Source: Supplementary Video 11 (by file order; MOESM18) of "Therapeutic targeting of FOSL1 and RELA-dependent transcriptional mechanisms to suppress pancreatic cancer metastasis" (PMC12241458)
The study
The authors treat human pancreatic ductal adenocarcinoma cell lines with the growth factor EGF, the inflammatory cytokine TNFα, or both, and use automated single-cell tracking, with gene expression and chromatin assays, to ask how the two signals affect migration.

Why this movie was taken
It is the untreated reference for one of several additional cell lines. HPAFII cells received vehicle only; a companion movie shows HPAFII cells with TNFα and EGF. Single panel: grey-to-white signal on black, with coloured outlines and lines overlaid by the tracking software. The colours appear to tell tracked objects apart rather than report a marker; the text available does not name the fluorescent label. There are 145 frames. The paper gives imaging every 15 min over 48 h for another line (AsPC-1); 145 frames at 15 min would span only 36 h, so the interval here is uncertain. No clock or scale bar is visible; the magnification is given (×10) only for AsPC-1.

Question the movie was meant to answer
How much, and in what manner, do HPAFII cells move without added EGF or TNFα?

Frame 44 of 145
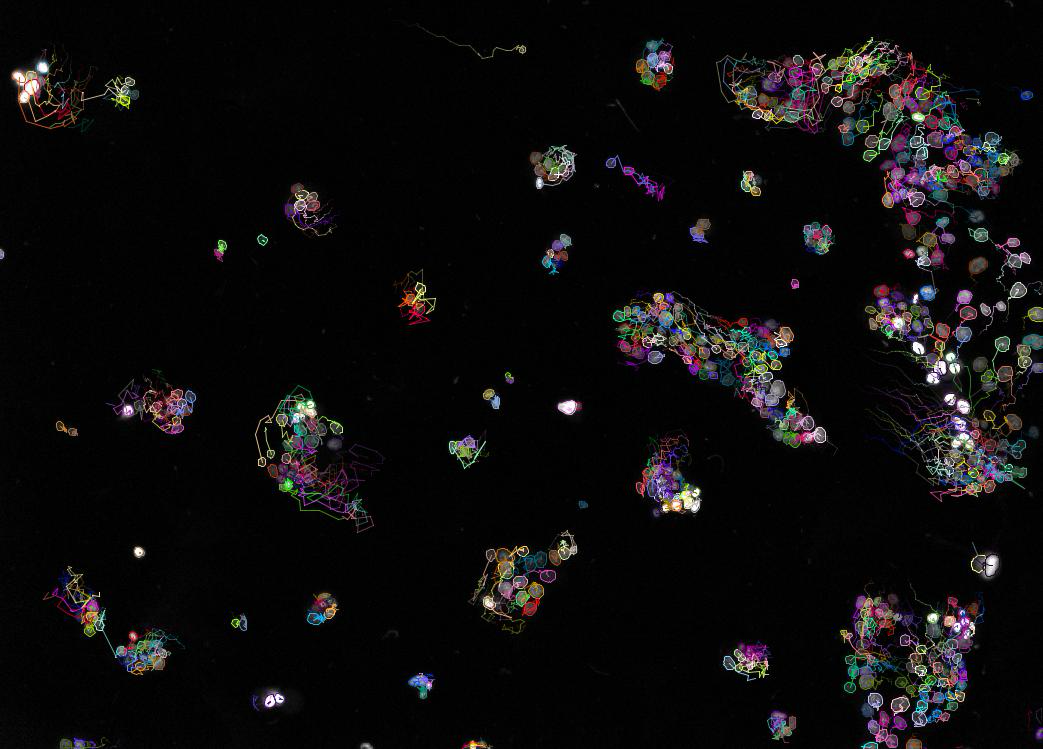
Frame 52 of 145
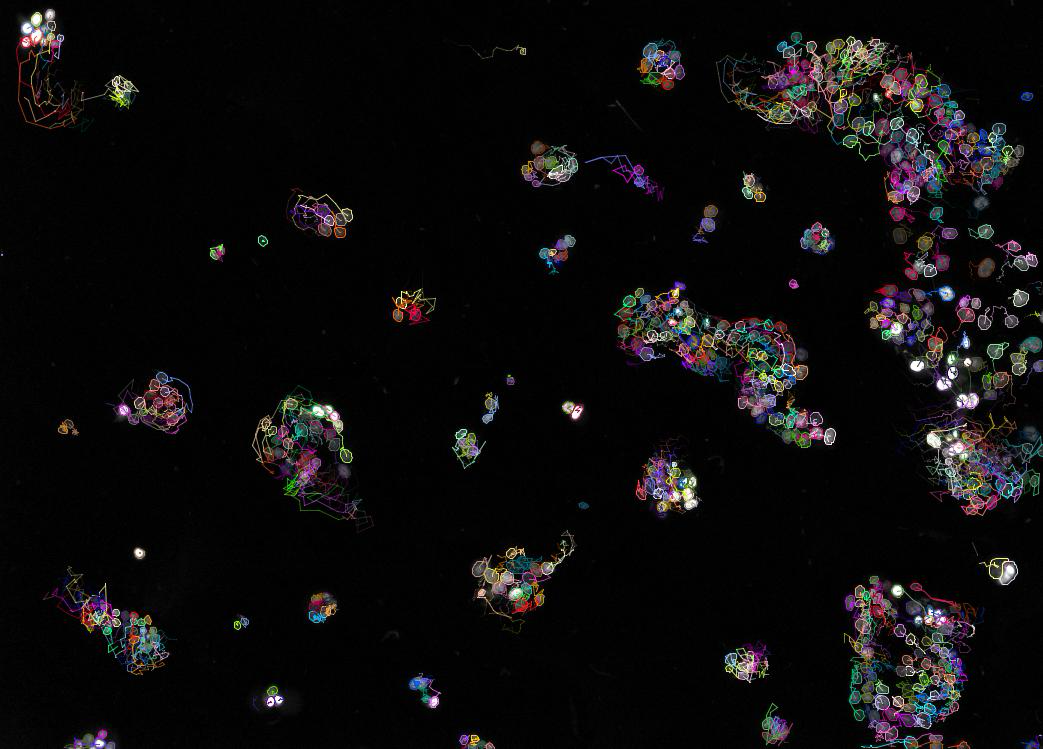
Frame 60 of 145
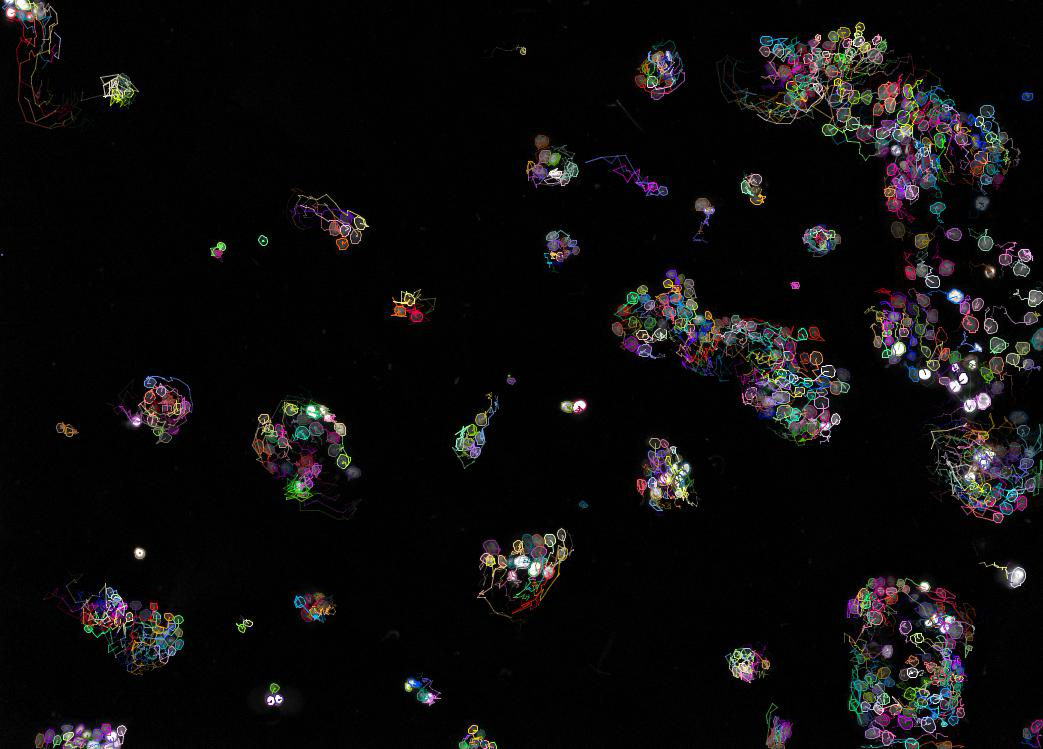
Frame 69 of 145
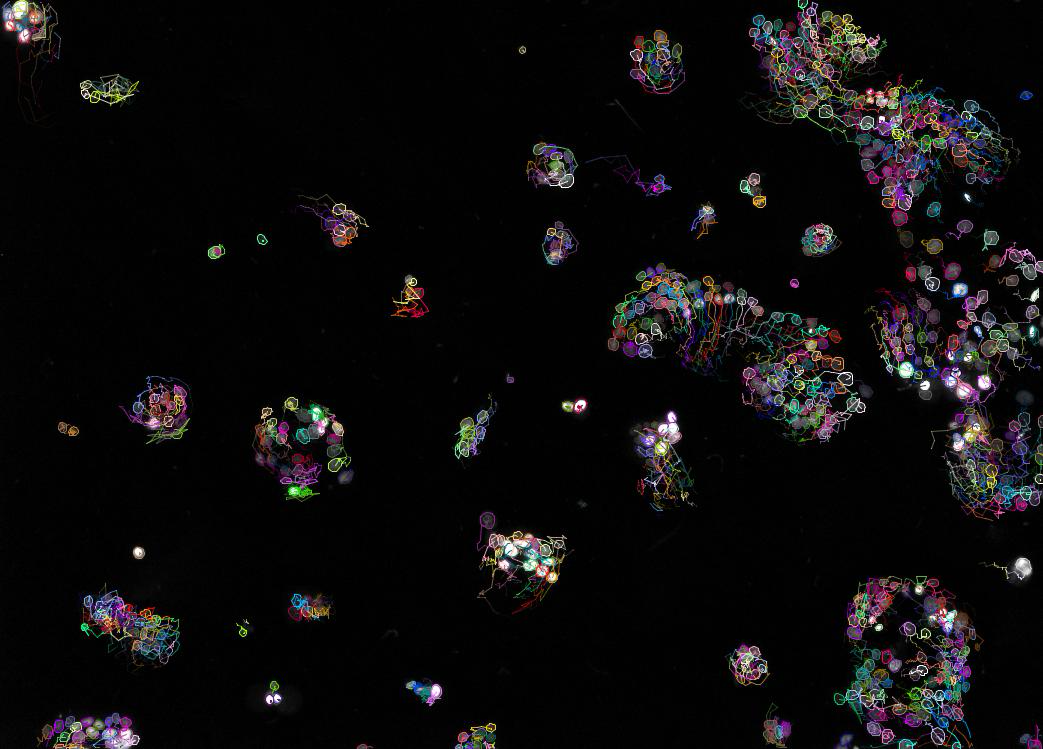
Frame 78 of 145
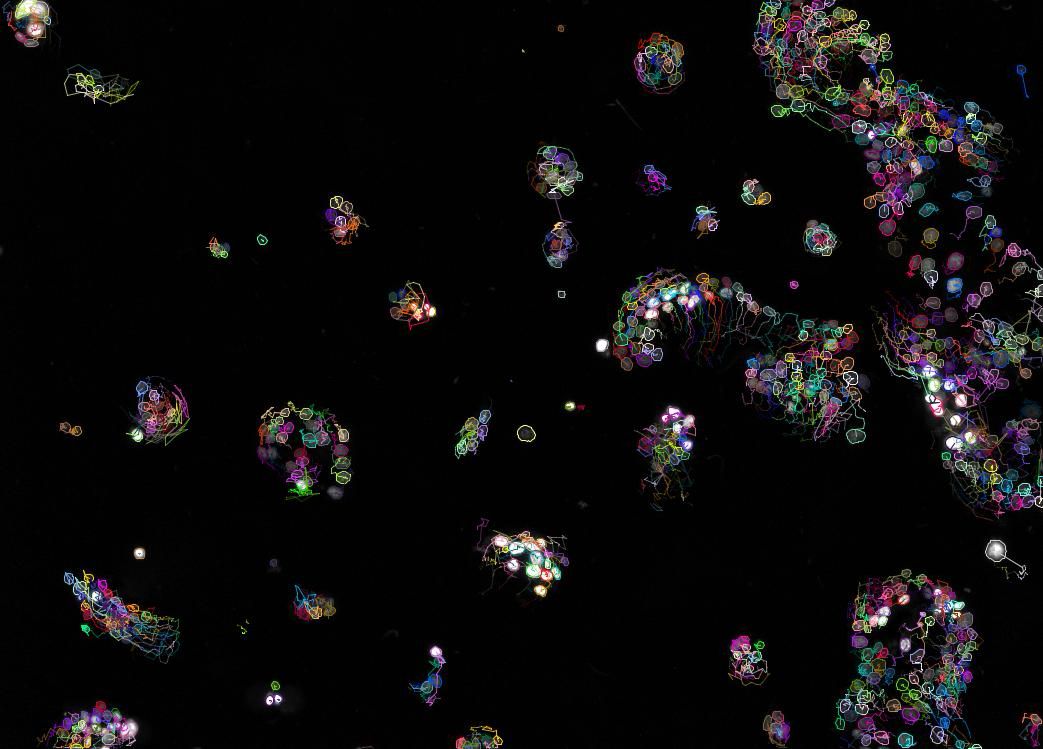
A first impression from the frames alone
Untreated islands rotate independently in both senses, and one island reverses its sense of rotation. Seen: nested curved tracks inside separate islands. At about frame 52 the left-central island turns clockwise while the island farther left turns anticlockwise. That left island turns clockwise from about frame 87 and strongly by frame 115, while another island turns the opposite way. Known: cohesive epithelial clusters can rotate when neighbours align their polarity. Inference: each island makes its own choice of direction, and that choice can be reset. The reversal is the less expected part and may follow a transient loss of order, a division, or the bright rim cell changing polarity. Rotation also gives long paths with little displacement, so it would affect single-cell motility readouts.

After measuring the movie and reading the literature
A cancer cell island reverses its spin
In one movie of untreated pancreatic cancer cells, some small islands turned slowly as a group in either sense, and one of the five islands examined clearly turned anticlockwise and later clockwise, for reasons that were not tested.

What is untested comes first. Reversal was not looked for in any other movie, divisions were not counted against direction, and nothing here measures polarity or adhesion. The result is one movie.

Small epithelial islands can turn as a unit when their cells align their crawling. The first reader saw this in untreated HPAFII islands, in both senses, with one island reversing. The pixels support that core.

The left island is the clear case. A large blue-outlined rim nucleus travels anticlockwise from the right side, over the top, to the left by frames 67-70. From frame 71 it goes back clockwise, passing the top at 84. A magenta rim nucleus on the opposite side also turns back at 69-72. The blue nucleus keeps its colour and visible interior through the turn, which argues against an identity swap. Independent linking gives +2.3 deg/frame in frames 38-68 (p=0.002), -2.2 in 104-132 (p=0.0002) and +1.8 in 134-144 (p=0.0002). Rotational correlation shows the same sequence. Drift is negligible.

Several results limit the claim. Windows were chosen after seeing the curves. Of 5 islands, 2 reach p<0.01 in both senses and 1, the left island, survives correction for 18 windows. That island has no net turn over 70-100 (p=0.55), so it loses rotation and regains it in the other sense. Left-central is not significant near frame 52 (p=0.27), and upper-right is not significant at all. In an unselected scan 4 of 65 windows pass p<0.01, two in each sense, and the left island's anticlockwise phase is not among them. Rotation is intermittent and weakly ordered.

Different senses do coexist: left clockwise with bottom-centre anticlockwise at 108-122, and left anticlockwise with lower-right clockwise at 52-68. That each island chooses independently is inference.

Elsewhere, the treated HPAFII movie has 4 of 68 windows at p<0.01, two in each sense. BxPC3 vehicle is at chance, 1 of 53.

The best explanation is spontaneous coherent rotation with a marginally stable sense. Cause is unknown: no clear division is visible in 61-78, and the bright rim cell's move near frame 70 is a single coincidence.

The source paper plots HPAFII mean instantaneous speed and track pictures (Fig. S2F), and its text search shows no mention of rotation. Whether rotation inflates that speed was not measured.

The nearest opened paper, PMC9943890, shows free T84 colonies rotating in either sense, each keeping it, and cites switching in MDCK cells and division-linked switching. What remains new is one change of sense in one unconfined pancreatic cancer island: a lead, not a result.

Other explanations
(a) Tracker identity swaps: 0.07 for the first change of sense in the left island, because a single large nucleus with unbroken colour and visible grey interior turns back. Zigzag yellow-green tracks at the lower rim in 60-72 do look like swaps.
(b) Stage drift or whole-island translation: excluded (translation removed).
(c) A division resets direction: 0.25. No clear division is seen in frames 61-78, but divisions were not counted and dim nuclei under overlays could hide one.
(d) The bright rim cell steers the island: 0.15. It is at the lower left or bottom until frame 70 and outside the left edge by 72-73: one coincidence.
(e) Random loss and re-formation of order: 0.5, fits the lack of net turn over 70-100.
(f) Contact with another island: about 0.05; none seen at 61-78.
For the smaller islands, chance from hand-chosen windows remains a live rival: upper-right fails, left-central fails near frame 52, and two of three lower-right windows are only borderline.

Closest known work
PMC9943890 (opened, passages read): T84 colon cancer colonies expanding freely. Same: small round unconfined carcinoma islands rotate, clockwise and anticlockwise equally likely, suppressed in large irregular ones. Differs: it reports one persistent sense, tracked for 12 h; here 1 island clearly changes sense. The same paper cites a switch of direction from time to time in confluent MDCK cells (Deforet 2014) and division associated with switching of collective rotation (Siedlik 2017). Siedlik 2017 (PMC5474845) could not be opened; known only from that citation and its title. PMC4686989 (abstract only): model of coherent angular motion under confinement. No PDAC island rotation paper was found in one search. Left as new: a change of sense in an unconfined PDAC island, seen once.

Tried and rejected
First detector produced nothing; the first correlation run timed out and the next failed on an array shape error. The per-step sign-flip null ignores persistence within a cell and was replaced by flips per track chain. Automatic following of the blue nucleus failed after about frame 88, so its late angles were discarded. Left-central clockwise 'at about frame 52' was not significant there (p=0.27). Upper-right rotation failed in both windows. Detection for the L3.6pl and AsPC1 movies did not finish. An earlier count of 66 windows in the treated movie was a miscount; it is 68.

